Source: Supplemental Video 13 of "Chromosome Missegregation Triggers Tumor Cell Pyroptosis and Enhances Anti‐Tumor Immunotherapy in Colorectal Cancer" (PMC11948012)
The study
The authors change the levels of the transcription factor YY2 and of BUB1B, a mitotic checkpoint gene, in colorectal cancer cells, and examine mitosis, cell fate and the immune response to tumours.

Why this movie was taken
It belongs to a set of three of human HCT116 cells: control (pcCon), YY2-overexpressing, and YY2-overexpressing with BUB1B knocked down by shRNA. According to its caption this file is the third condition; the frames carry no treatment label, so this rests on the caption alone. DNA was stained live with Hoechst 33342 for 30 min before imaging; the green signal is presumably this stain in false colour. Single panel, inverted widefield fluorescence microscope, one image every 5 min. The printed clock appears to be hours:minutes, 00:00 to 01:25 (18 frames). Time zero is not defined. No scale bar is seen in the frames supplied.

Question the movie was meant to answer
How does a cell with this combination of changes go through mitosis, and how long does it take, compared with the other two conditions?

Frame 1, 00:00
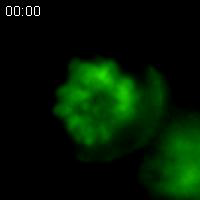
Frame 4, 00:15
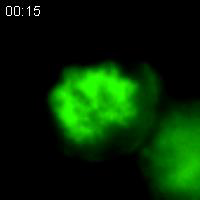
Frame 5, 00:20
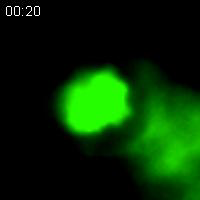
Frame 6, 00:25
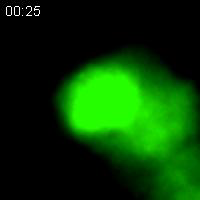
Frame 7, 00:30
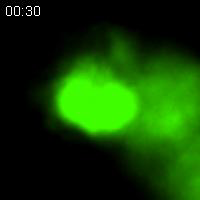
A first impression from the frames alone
The early ring may still be a prophase nucleus, which would shorten this cell's mitosis to a control-like length. Seen: for the first 15 minutes the chromatin keeps a nearly constant, nucleus-sized outline while a dark centre fills and the texture coarsens. Between 00:15 and 00:20 its area drops abruptly, by roughly a third or more by eye. Known: late-prophase chromatin is condensed inside an intact envelope, nucleoli exclude DNA and disperse before envelope breakdown, and chromosomes move inward soon after it. Inference: the dark centre may be a dispersing nucleolus and the collapse may mark envelope breakdown. Breakdown to probable anaphase would then be about 45 to 50 minutes, inside the control's 40 to 50, rather than the minimum of about an hour given in the notes. The scalloped outline still supports a prometaphase rosette, so this is an alternative that changes the comparison between conditions, not a settled reading.

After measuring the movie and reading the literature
When this cell's mitosis began is unclear
In one filmed cell, a ring of condensed chromosomes keeps nearly the same size for 15 minutes before suddenly tightening, so its mitosis lasts either about 45 minutes, like the three control cells examined, or more than an hour, depending on an envelope opening that the movie cannot show; the paper's own figure starts this cell's clock part-way through the ring.

No movie here carries an envelope, tubulin or nucleolar marker, so the deciding test cannot be run. The question is whether the ring of chromosomes at the start of Video 13 is still inside a nucleus; if so, this one cell's mitosis is as short as a control's.

What is seen. With brightness-scaled thresholds the chromatin keeps its size for 15 minutes, within about 10%, then loses about a quarter of its area between 00:15 and 00:20. The reader's 'a third or more' is too high, though saturation may hide some loss; at a 75% threshold the drop disappears. The dark centre fills; texture does not measurably coarsen. None of 5 other movies shows such a plateau; 4 of 5 go from full nucleus to compact chromosomes in one step.

Timing. From the first collapsed frame to the first two-mass or waisted frame, this cell takes 45 minutes. The three controls take 35-45 and the YY2-only cell 90. The reader's arithmetic therefore holds under that criterion. If the ring is already post-breakdown, the interval is at least about 65 minutes.

Which is it? Projecting arms round an empty centre and a somewhat small ring relative to the later plate favour a prometaphase rosette, a known shape formed around the nascent spindle (PMC5832872). Against it, 15 minutes is a long plateau: chromosome scatter falls within 8 minutes of breakdown in U2OS (PMC6634967). The size ruler overlaps at another threshold, and saturation could explain the weaker collapse. I put post-breakdown at about 50% and breakdown within the plateau at 40%. Tilt may contribute, since a control flips from plate to ring in one frame.

The paper. Methods time mitosis from envelope breakdown to anaphase, and the passages retrieved name no marker. Figure S9G shows this cell, and its 0:00 still is movie clock 00:10, the third ring frame. The displayed clock thus already starts inside the plateau: 55 minutes to the waisted figure, not 65. The control and YY2-only rows start at a full nucleus. The shortening is in the paper as means of 71.74 and 63.80 minutes. S1M, S7A and main Figure 5 were not viewed.

What is left is a staging caveat. Both knockdown movies opened start from condensed chromosomes and the other four from nuclei, but two cells cannot show bias, and in this cell the displayed zero may lengthen the value. No new biology.

Decisive test: an import reporter or lamin with tubulin, scored blind across all conditions.

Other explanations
1. Late prophase, breakdown between 00:00 and 00:20 (about 40%; the reader's alternative). FOR: plateau then one-step drop, as in the 4 movies that begin with a nucleus; the centre could be a dispersing nucleolus; the authors' clock starts inside the plateau. AGAINST: projecting arms, somewhat small ring, weaker drop; each weak, see above.
2. Tilt of a pole-on ring or plate rather than shrinkage (about 25% as a contributor to the drop; compatible with the best reading). FOR: Video 7 flips from an edge-on plate to a face-on ring in one frame. AGAINST: the frame 5 mass is rounded, not bar-like. Not tested in 3D.
3. Artefact of display or saturation for the whole drop (about 5%). AGAINST: bloom enlarges frame 5, and the loss appears at every threshold from 30% to 60% and at three fixed levels. FOR: it vanishes at 75%.
4. Light- or dye-induced slow prometaphase (about 10% as a contributor). Strong illumination delays alignment (PMC10620154); controls had the same stated regime. Untested.

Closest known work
Nearest: PMC11948012 (source, opened): same cell, its displayed clock and the population times. Left over: the staging ambiguity of the ring, which the passages read do not discuss; a caveat, not new biology.
PMC5832872 (opened): defines the prometaphase rosette after breakdown around the nascent spindle in HeLa; same kind of shape, but with tubulin and kinetochore markers, and faster.
PMC6634967 (opened): chromosome scatter falls within 8 min of breakdown, timed by a nuclear reporter in U2OS; a proper 3D form of the area criterion, in another line.
PMC10620154 (opened): light prolongs mitosis and delays alignment in RPE1; no BUB1B or YY2.
PMC5155540 (not opened, search listing only): states that BubR1 depletion accelerates mitosis; agrees with the direction of shortening.

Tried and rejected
Area curves for the whole movie: the mask merges with the neighbour in frames 6-11, so only frames 1-5 and 12 onward were used. Outline roughness and solidity: overlap between known nuclei and known mitotic figures. Video 7 prophase area: merged with a bright neighbour. Ring-to-plate ratio: separates at 40% but overlaps at 60%, so weak. 75% threshold: drop disappears. Cytoplasmic crescent as a breakdown marker: a faint rim also seems present in the pcYY2 0:00 still, so not used. Absolute sizes: not compared, since the main file is 200 px and the others 400 px with unverified scale. Figure-to-movie matching was by eye; the figure could not be correlated numerically. The folder other8 was present but not opened by me and was not used.

